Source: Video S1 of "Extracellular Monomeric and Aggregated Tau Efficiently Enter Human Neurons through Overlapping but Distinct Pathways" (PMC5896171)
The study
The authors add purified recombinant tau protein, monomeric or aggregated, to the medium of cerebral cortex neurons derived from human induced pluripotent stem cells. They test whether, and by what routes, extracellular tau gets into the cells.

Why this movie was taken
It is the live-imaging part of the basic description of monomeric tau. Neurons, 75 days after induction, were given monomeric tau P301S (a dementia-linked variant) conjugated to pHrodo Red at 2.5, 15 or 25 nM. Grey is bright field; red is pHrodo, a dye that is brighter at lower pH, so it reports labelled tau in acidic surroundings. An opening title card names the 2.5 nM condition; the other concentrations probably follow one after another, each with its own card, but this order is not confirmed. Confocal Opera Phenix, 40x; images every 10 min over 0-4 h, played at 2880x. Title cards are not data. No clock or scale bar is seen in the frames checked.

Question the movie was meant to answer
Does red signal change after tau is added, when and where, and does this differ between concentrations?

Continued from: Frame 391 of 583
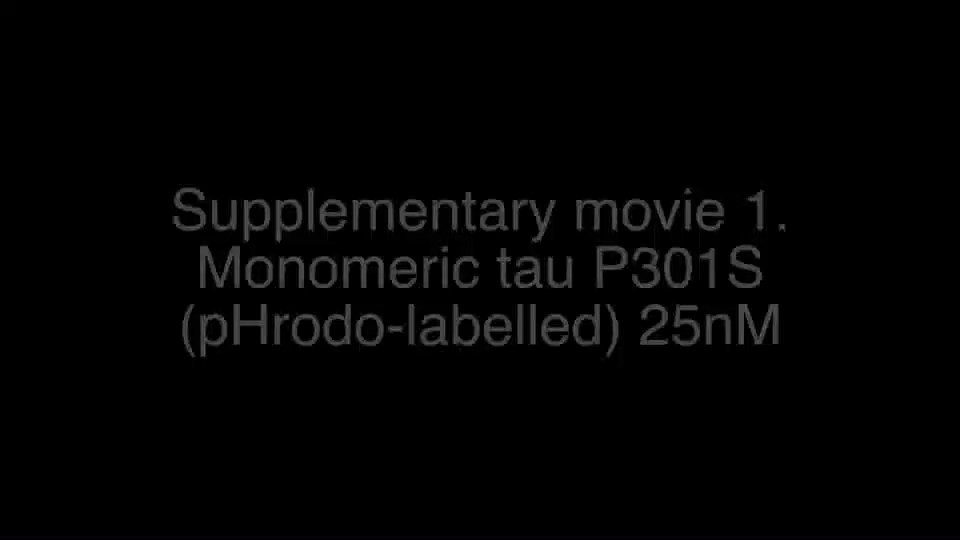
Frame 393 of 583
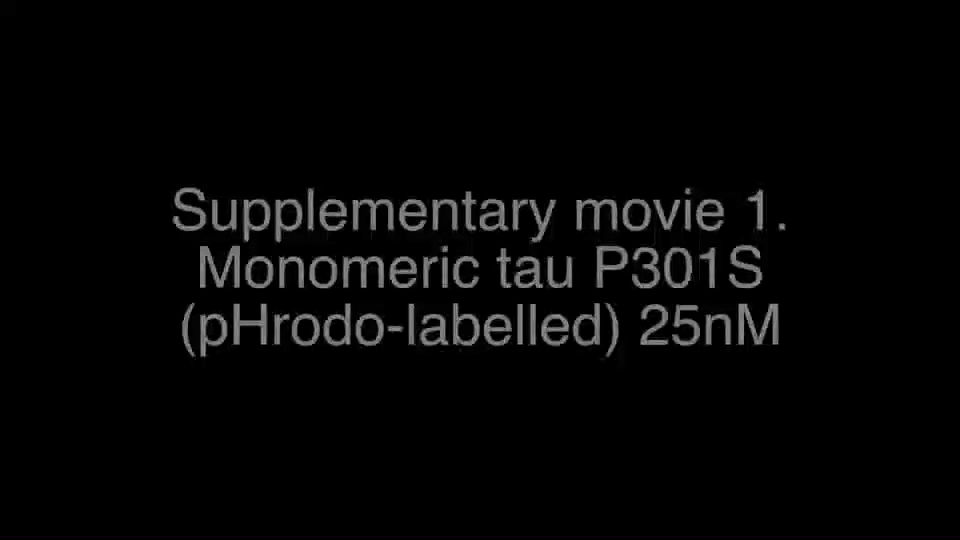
The 25 nM neurons remain out of view while their title card brightens, so this interval shows nothing about tau uptake and does not test whether the nearly pHrodo-dark field glimpsed before the card belongs to this dose.

When cells return, the most informative sign will be where pHrodo first appears, as well as how fast. If the single ovoid somata on the fine neurite mat fill with puncta, neuronal uptake becomes more likely than it was at 15 nM, where much of the signal bordered the somata. If flat, motile cells load first again while those somata stay dim, cell type probably shapes the signal at least as much as dose does.

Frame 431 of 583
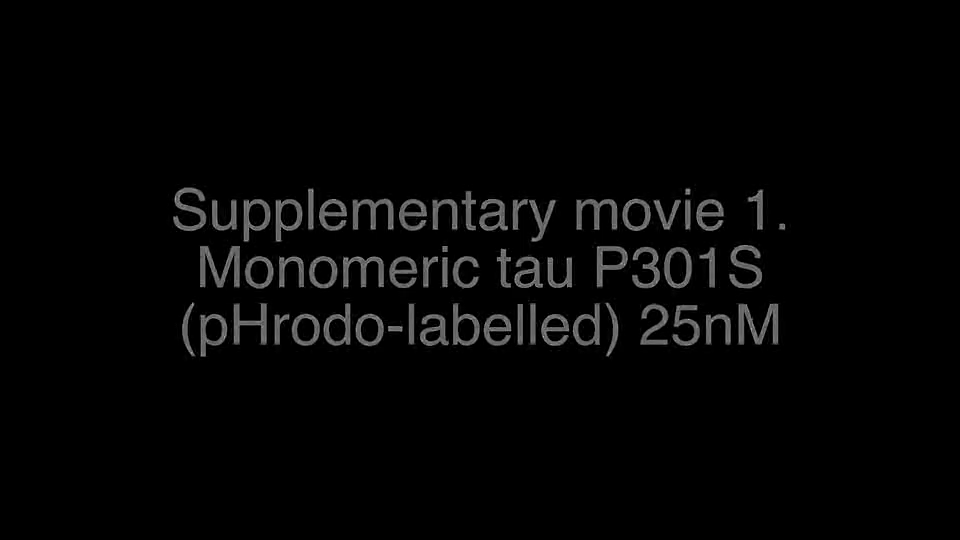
The 25 nM neurons are still out of view, because their title card only brightens, holds and fades. This interval therefore adds nothing about tau uptake, and none of it counts toward the culture's 0-4 h.

When cells return, the first image may not be theirs: after the 15 nM card, the loaded 2.5 nM cells reappeared briefly before the new field. A pHrodo-bright start in the arrangement of the 15 nM network would thus be another carry-over, whereas a nearly dark field with single ovoid somata and a compact round-cell cluster would confirm the earlier glimpse as this dose's baseline. From there, the delay before pHrodo rises would reflect mainly how quickly endosomes form, acidify and collect enough tau to be seen. The later slope would reflect the balance between continued delivery and any loss of tau or dye.

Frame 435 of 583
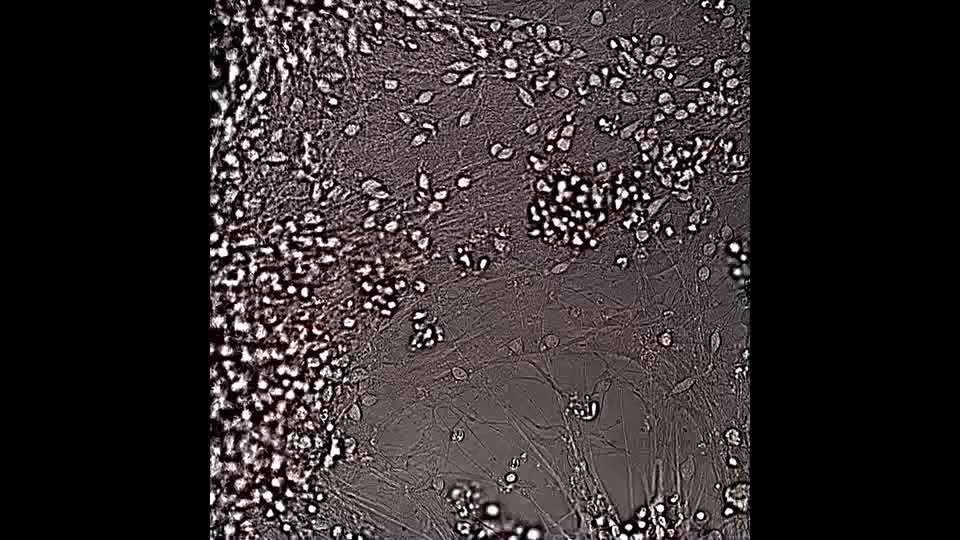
The 25 nM neurons come into view with little labelled tau in acidic compartments. Their crowded clump, single ovoid and spindle-shaped somata and compact round-cell cluster match the field glimpsed before the card, so that preview very probably belonged to this dose, and this image can serve as its baseline.

Most of the weak tint is even: the bare ground, crossed by only a few neurites, carries nearly as much as most of the neurite mat, and about as much as the first images at 2.5 and 15 nM. It does not grow with dose, so it is probably background or display offset rather than free tau. Slightly above it lie traces within the clump and a diffuse band where the mat borders the bare ground. A uniform offset would not give those; tau in the first acidified endosomes of neurites or flat cells would, but so would dim dye on their surfaces or autofluorescence. No distinct puncta decide between them.

Most single somata and the round-cell cluster are at background level. A tenfold higher dose than the first has therefore not produced heavy loading by this first image, leaving the subsequent rise as the real test.

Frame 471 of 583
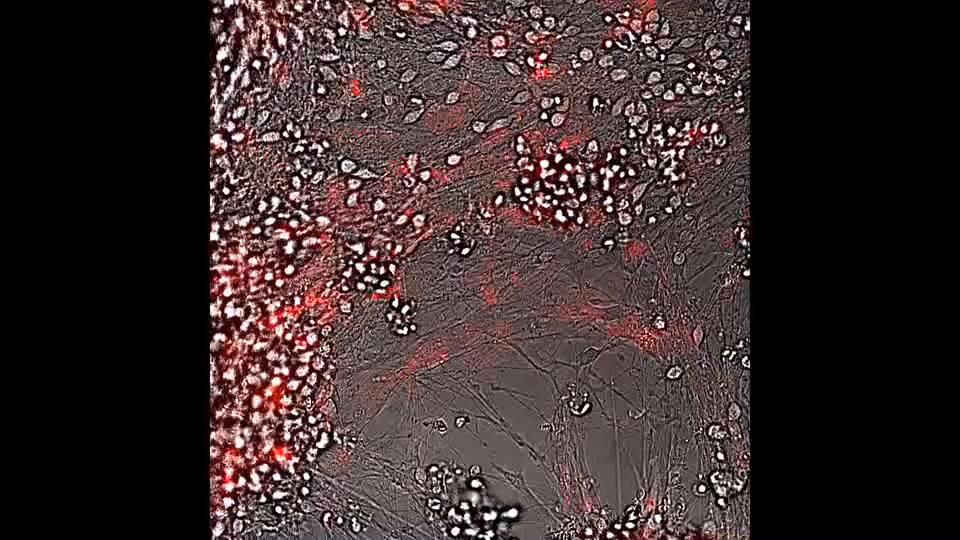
The cells are now moving labelled tau into acidic compartments quickly. Within roughly an hour, by playback speed, pHrodo climbs from traces to strong signal through the clump and mat, with no plateau and a visible gain already within 10-20 minutes. The 15 nM field started more quietly and the 2.5 nM field was still hazy much later, so the order fits dose-dependent endocytosis, though each dose shows one field of different density.

Loading intensifies where traces first appeared: a hot spot low in the clump brightens early, and faint patches on the mat become granular and elongated along its curved edge. Those traces were therefore probably early uptake sites. The bare ground does not brighten, so free tau cannot explain the rise.

The granular patches fit lysosome-rich flat cells beneath neurites, or neurites themselves. Around two in five single ovoid and spindle-shaped somata now carry clear pHrodo and the rest remain dim, so neuronal uptake stays unproven. Signal around the largest cluster of refractile bodies lies mostly between or beneath them; the bodies themselves are too bright in bright field to show pHrodo.

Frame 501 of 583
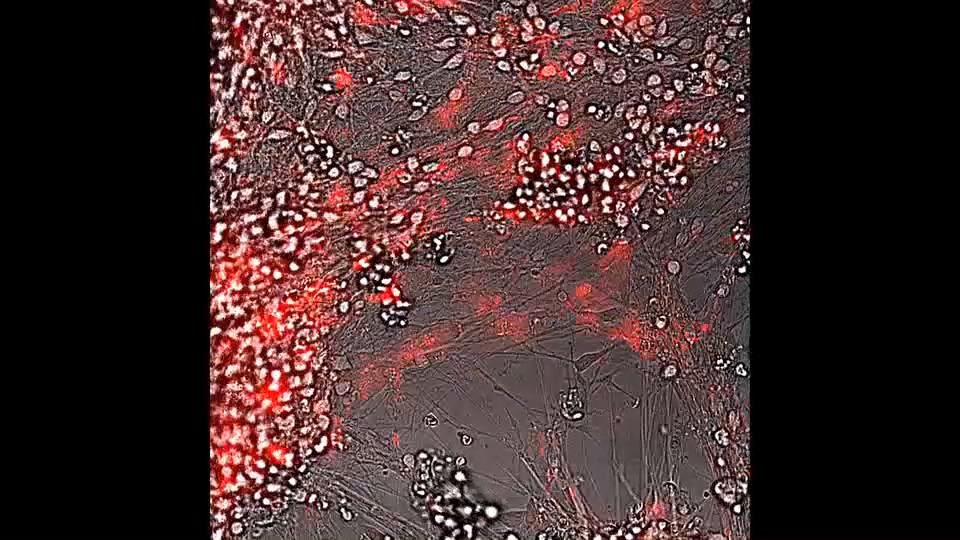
The cells go on moving labelled tau into acidic compartments over roughly another 50 minutes by playback speed. pHrodo rises steadily through the clump, neurite mat and curved edge, with no clear plateau, although the clump's hot spots are nearing display saturation. The bare ground brightens only slightly, so the signal remains cell-associated.

About three quarters of the single ovoid somata in the upper network now stand clearly above the bare ground, which strengthens the case for neuronal uptake. They are about as bright as the mat around them, however, so signal from above or beneath could contribute, and they remain much dimmer than the granular patches. Several of those patches compact, broaden or shift more than neighbouring somata do, which suits motile flat cells or lysosomes being redistributed inside them.

Beside the clump, intense pHrodo builds between two groups of refractile round bodies and then along the far border of one, while the rims of most bodies stay dark. Flat cells wedged among them are a likely source; the bodies may be unhealthy or poorly endocytic, though their own glare would hide pHrodo inside them. The largest cluster differs, its dark spaces now brightening along with the mat.

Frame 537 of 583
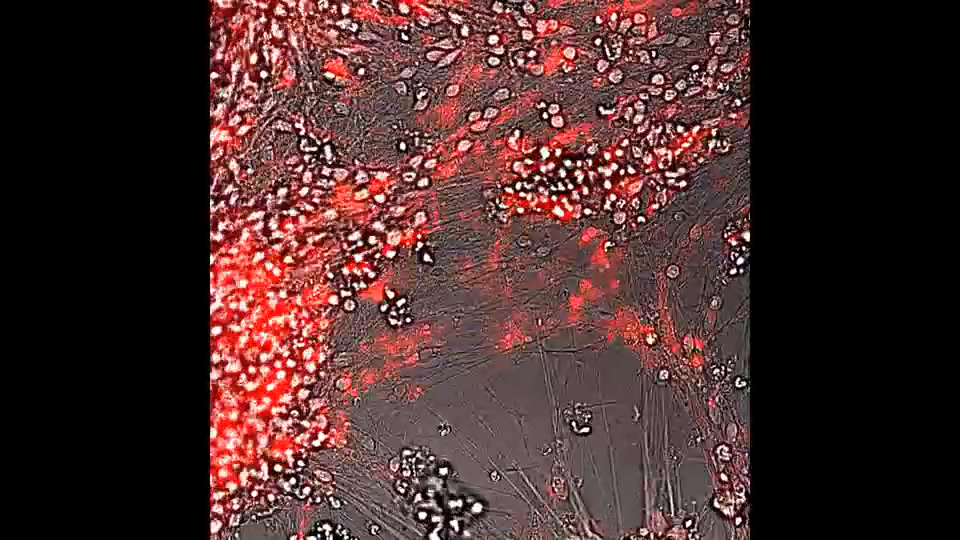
The cells keep adding labelled tau to acidic compartments over roughly another hour by playback speed. Within the large clump, separate hot spots merge into a nearly continuous bright region. The rise shows no clear plateau, though display saturation now hides further gains there, while the bare ground hardly changes.

Beside the clump, the upper group of refractile bodies loosens and shifts away from the lower one, exposing a smooth, roughly triangular pHrodo-bright area between them. It becomes broader and less intense, as a flat cell spreading its vesicles over a wider area would. This supports my guess that flat cells carry the signal there, because the rims of the lower bodies remain dark.

Along the curved edge, patches split or rearrange into granular groups, consistent with moving cells or redistributed lysosomes. A web of fine processes extending into the bare ground also withdraws, leaving straighter strands, probably under tension. Nearly all single ovoid somata now carry pHrodo above the bare ground, at about the level of the surrounding mat, but the brightest flat patches remain several times stronger.

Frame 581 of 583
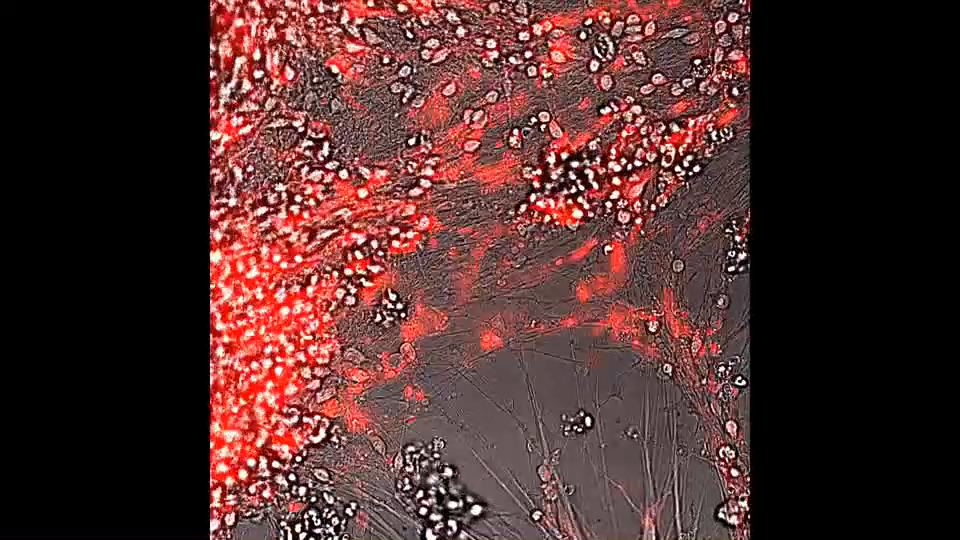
The cells keep delivering labelled tau to acidic compartments to the end of the 25 nM sequence, about 4 h in by playback speed, but pHrodo gains are now modest. The saturated clump cannot reveal more, yet areas within the display range also rise at well under half their rate in the first two hours. Loading is therefore slowing, as at 15 nM, with no plateau established; degradation, filling of binding sites, tau depletion or bleaching could contribute.

Much of the change is redistribution. Near the clump, scattered granules gather into a broad, angular cell outline; another patch appears at the clump's border and spreads along the curved edge, and one below the largest refractile cluster stretches parallel to neighbouring neurites. This strengthens the case for motile flat cells, probably progenitors or glia, using neurites as tracks. That cluster tightens; signal concentrates along its lower border and among somata beside it while its middle stays darker. The loose cluster over bare ground stays at background. Ovoid somata match the mat around them and remain well below the brightest flat patches, leaving neuronal uptake likely but unproven.

Across doses, the signal stayed cell-associated and rose earlier and higher with more tau. In the first hour, before saturation matters, the 25 nM field also outpaced the 15 nM one, but differing fields prevent a firm comparison, and the movie cannot identify the uptake route.

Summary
Human cortical neurons, clumped and linked by neurites, share the culture with flat cells that may be progenitors or glia. Endocytosis probably carries extracellular tau into vesicles that proton pumps acidify, brightening its pHrodo label; continued delivery then loads late endosomes and lysosomes. In other work, human neurons take up monomeric tau largely through the receptor LRP1 (PMC12436637).

Times are estimated from playback speed, each dose spanning about 4 h. At 2.5 nM (frames 45-191), signal stayed near background for about an hour, was clear by about 2.5 h (frame 137), and was still rising steadily at the end. At 15 nM (241-387), signal began rising after 20-30 min, was strong in the large clump by about 2 h (319), then rose at about half that rate. At 25 nM (435-581), it rose within 10-20 min and was strong within about 1 h (471); hot spots later merged and neared display saturation, and unsaturated areas slowed too. Meanwhile, apparently motile flat cells shifted and spread, and neurites bundled. No dose showed an established plateau. Abrupt losses of signal between sequences were cuts, not tau clearance.

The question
The movie answers this partly. It clearly shows pHrodo signal rising after tau addition at every dose: compare frames 45 and 191 (2.5 nM), 241 and 319 (15 nM), and 435, 471 and 581 (25 nM). The rise was gradual and confined to cells and neurite mats, strongest in clumps and granular flat patches, while bare ground hardly changed. The faint even tint of each first image was similar at all doses, so it is probably background. Signal appeared sooner and stronger with each higher dose; at 1 h the field-average gain was just detectable at 2.5 nM and almost three times larger at 25 than at 15 nM, before saturation matters. This is consistent with dose dependence. However, each dose has one field of different density, no untreated control is shown, and late saturation hides part of the 25 nM rise. Neuronal uptake is likely but unproven, and the route is not identified.

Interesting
1. The brightest flat, apparently motile patches load well beyond the ovoid somata (191, 581), although at 25 nM nearly all somata come to match the surrounding mat. Progenitors or glia may take up tau faster, or have more acidic lysosomes; cultured astrocytes do internalise monomeric tau (PMC6504834). I am fairly confident of the contrast, not of cell identity, and signal above or beneath somata could add to theirs. Staining the same fields for MAP2, SOX2 and GFAP, with a pH-insensitive second dye on tau, would separate cell type, uptake and acidity.

2. The rims of loose clusters of refractile round bodies stay dark beside loaded neighbours (191, 387, and the loose cluster over bare ground at 581), whereas the largest 25 nM cluster fills with signal between its bodies. The loose ones may be dying, poorly endocytic or out of focus. Confidence is low to moderate, because the overlay cannot show pHrodo in bodies that are already white in bright field; separate channels, a viability dye, labelled dextran and z-stacks would test this.

3. Loading slows in the second half at 15 and 25 nM but not overall at 2.5 nM, including in areas that are not saturated (319-387, 501-581). Binding sites may fill, degradation may catch up, tau may run short, or the dye may bleach. I am confident of the slowing in these fields, not of its cause; replicate fields, longer imaging and a tau washout would distinguish them.

